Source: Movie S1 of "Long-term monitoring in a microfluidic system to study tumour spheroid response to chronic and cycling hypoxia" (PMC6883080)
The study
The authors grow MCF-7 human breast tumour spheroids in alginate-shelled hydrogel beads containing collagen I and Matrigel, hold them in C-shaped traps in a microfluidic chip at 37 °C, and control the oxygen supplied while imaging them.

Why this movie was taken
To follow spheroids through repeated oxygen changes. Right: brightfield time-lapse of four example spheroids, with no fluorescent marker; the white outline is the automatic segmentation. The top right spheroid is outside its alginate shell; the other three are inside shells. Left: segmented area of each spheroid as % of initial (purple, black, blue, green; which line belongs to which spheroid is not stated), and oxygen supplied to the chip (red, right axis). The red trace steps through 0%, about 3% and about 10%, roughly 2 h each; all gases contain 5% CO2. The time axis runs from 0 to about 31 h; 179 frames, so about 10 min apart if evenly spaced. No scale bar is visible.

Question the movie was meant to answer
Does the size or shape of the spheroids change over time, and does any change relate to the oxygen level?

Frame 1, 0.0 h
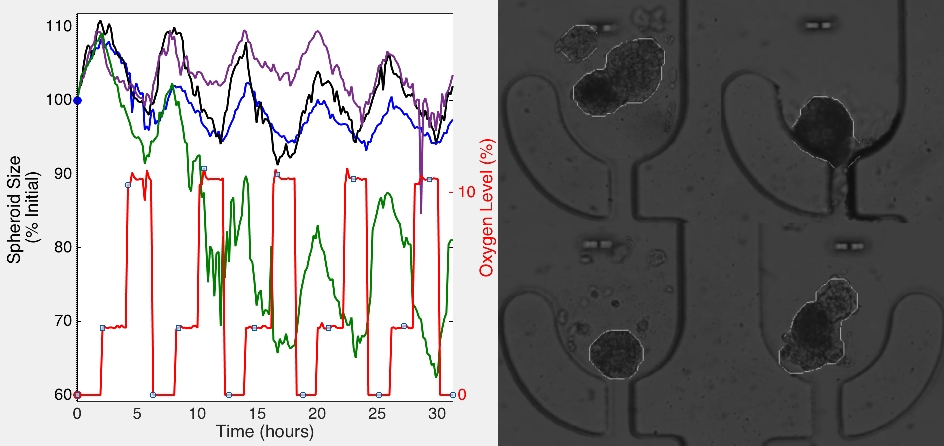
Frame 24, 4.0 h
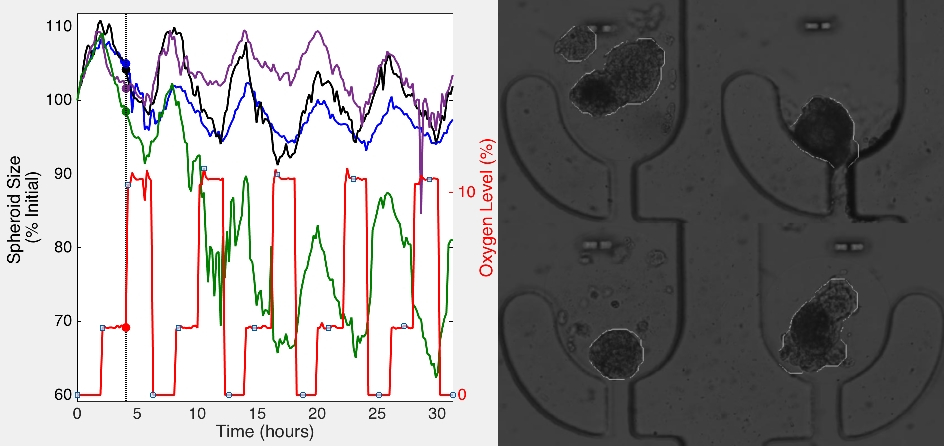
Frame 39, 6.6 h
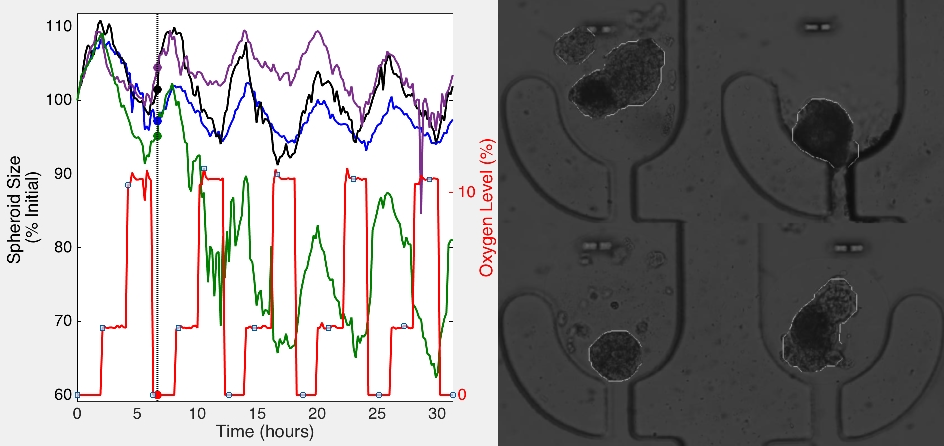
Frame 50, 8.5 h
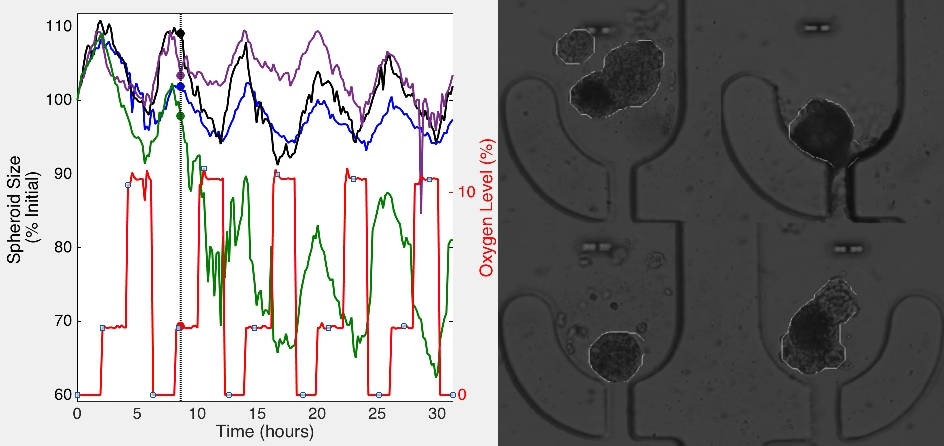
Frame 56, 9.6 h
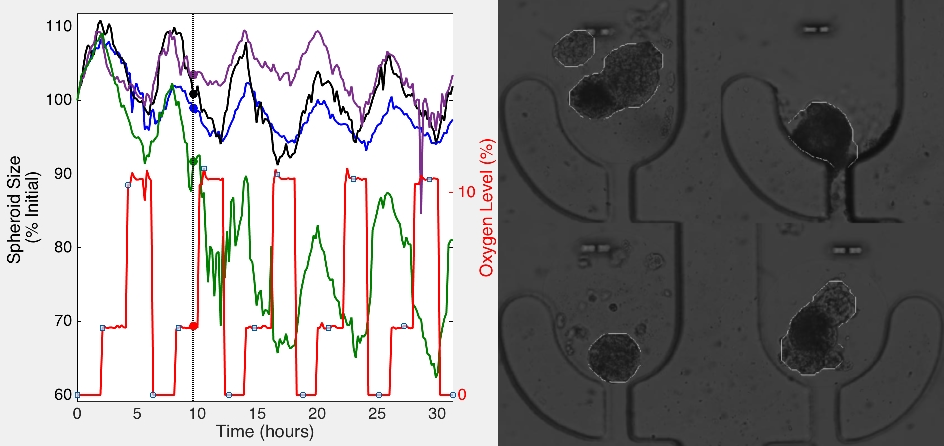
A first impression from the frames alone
Spheroids swell reversibly in each of six anoxic exposures and compact after reoxygenation. Seen: area rises in all six 0% periods and falls after oxygen returns. Shelled tissues gain about 6-14 points per full exposure, and the unshelled dense body swells too, so loose outlines alone do not explain it. If the 94 to 108% rise of the compact round spheroid (11.8-14.0 h) were isotropic, its volume would grow by roughly 23%. Established: energy block can cause ion and water uptake in other cells and tissue slices (PMC4383472). Inference: impaired ion pumping or slackened cortical tension. Flattening or opening of intercellular space are also possible. The response is the movie's central result; its mechanism is what remains open.

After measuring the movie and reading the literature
Tumour spheroids swell reversibly when oxygen is removed
Four of four filmed balls of breast cancer cells grew several percent larger in outline each time oxygen was removed and shrank after it returned, which is the main result the authors already published.

All four spheroids swell without oxygen and compact after it returns. Projected area has a net rise in 24 of 24 spheroid-by-anoxia periods and a net fall in 20 of 20 complete oxygenated intervals. Net rises are 2.5-10 points in the three curves other than green and 5-17 in green. The last anoxic period has no recovery in the movie.

Those curves are the authors' segmentation, so I asked whether the tissue itself stretches. Registering internal texture shows more expansion in anoxia than in oxygen in all four spheroids, while dust and walls show only a small opposite change. This check is imperfect. Expansion was positive in 6 of 6 anoxic periods in three tissue regions, but in 4 of 6 in the round bottom-left spheroid and only 3 and 2 of 6 in the two dense cores, where the method accumulates false contraction. Growth also begins to turn 1-8 frames before some gas switches, so timing is not exact. The unshelled spheroid responds, but its plotted amplitude is partly an outline change at the trap neck.

Movie S2 repeats the result with a longer anoxia. Three of four bodies expand by roughly 16-37% and reverse, beginning about half an hour after oxygen returns; the fourth changes only about 4%. Traps and bead dust do not follow. The doxorubicin movies were not usable.

What is seen is a change in projected area. Volume, height, pump activity and contractility were not measured and cannot be from these files. Cell swelling is the best explanation, because the paper's membrane stain shows no gaps and faster cell enlargement at 0% than 20% oxygen. However, cells also enlarged in the 20% control, one of six two-photon spheroids shrank, and 25 of 28, not all, brightfield spheroids responded. ATP shortage with slowed ion pumping is inference with precedent (PMC4383472). Flattening remains open; the reader's 23% volume figure assumes isotropy. Pressure, carbon dioxide and bead swelling are controlled in Figs 2 and S2; constant 20% oxygen gives irregular drift without a regular cycle.

The source paper states this in its abstract, plots it in Fig 2 and describes it in the movie caption. Its discussion already offers most of the reader's mechanisms; slackened tension is the addition, with no direct support. Searches found no other report of cyclic spheroid swelling, in line with the authors' own claim to be first. Nothing new is left, so interest is low.

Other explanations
Flattening at constant volume: about 10%; not excluded, and the authors warn area overstates volume for Z-confined spheroids. The reader's 23% is right arithmetic (108/94 to the power 1.5) on an untested isotropy assumption.
Slackened cortical tension: about 10% as main cause; untested by anyone here.
Loosened contacts or intercellular space: about 4%; Fig 3e shows no gaps.
Gas pressure, CO2, focus or magnification: about 1%; beads, walls and dust do not follow the cycle, tank pressure and CO2 do not track it. Drift at constant 20% O2 occurs (3 spheroids, irregular swings of 10-20 points and more, Fig S1) but shows no regular 6-h cycle.
Segmentation: excluded as the source of the cycle in the tissues where texture agrees; it does affect the green amplitude.

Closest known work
PMC6883080 (opened; the source): the same observation in the same movie, the same leading mechanism, plus a cell-level membrane test. Nothing in the finding is left as new.
PMC4383472 (opened): review of swelling from hypoxia, energy block or ouabain in cells and tissue slices; same general mechanism, no oxygen-cycled spheroids.
Search openings only, not opened: PMC4570408 (oxygen-control chip for chronic and cyclic hypoxia), PMC10887112 and PMC8394550 (spheroid chips); no cyclic swelling in the text shown. Skiles et al. known only through the source's citation.

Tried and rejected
Threshold segmentation of S1 and texture-threshold segmentation of S2 leaked into walls and debris. Filling the drawn outline failed twice; the polar version has 24-38% angular coverage and is used only to match curves. First oxygen schedule was up to 3 frames late and was replaced; its automatic replacement in a check failed and was discarded; a check is used. Duplicate frames: none; drift up to about 8 px removed. Two-photon areas confounded by dye.

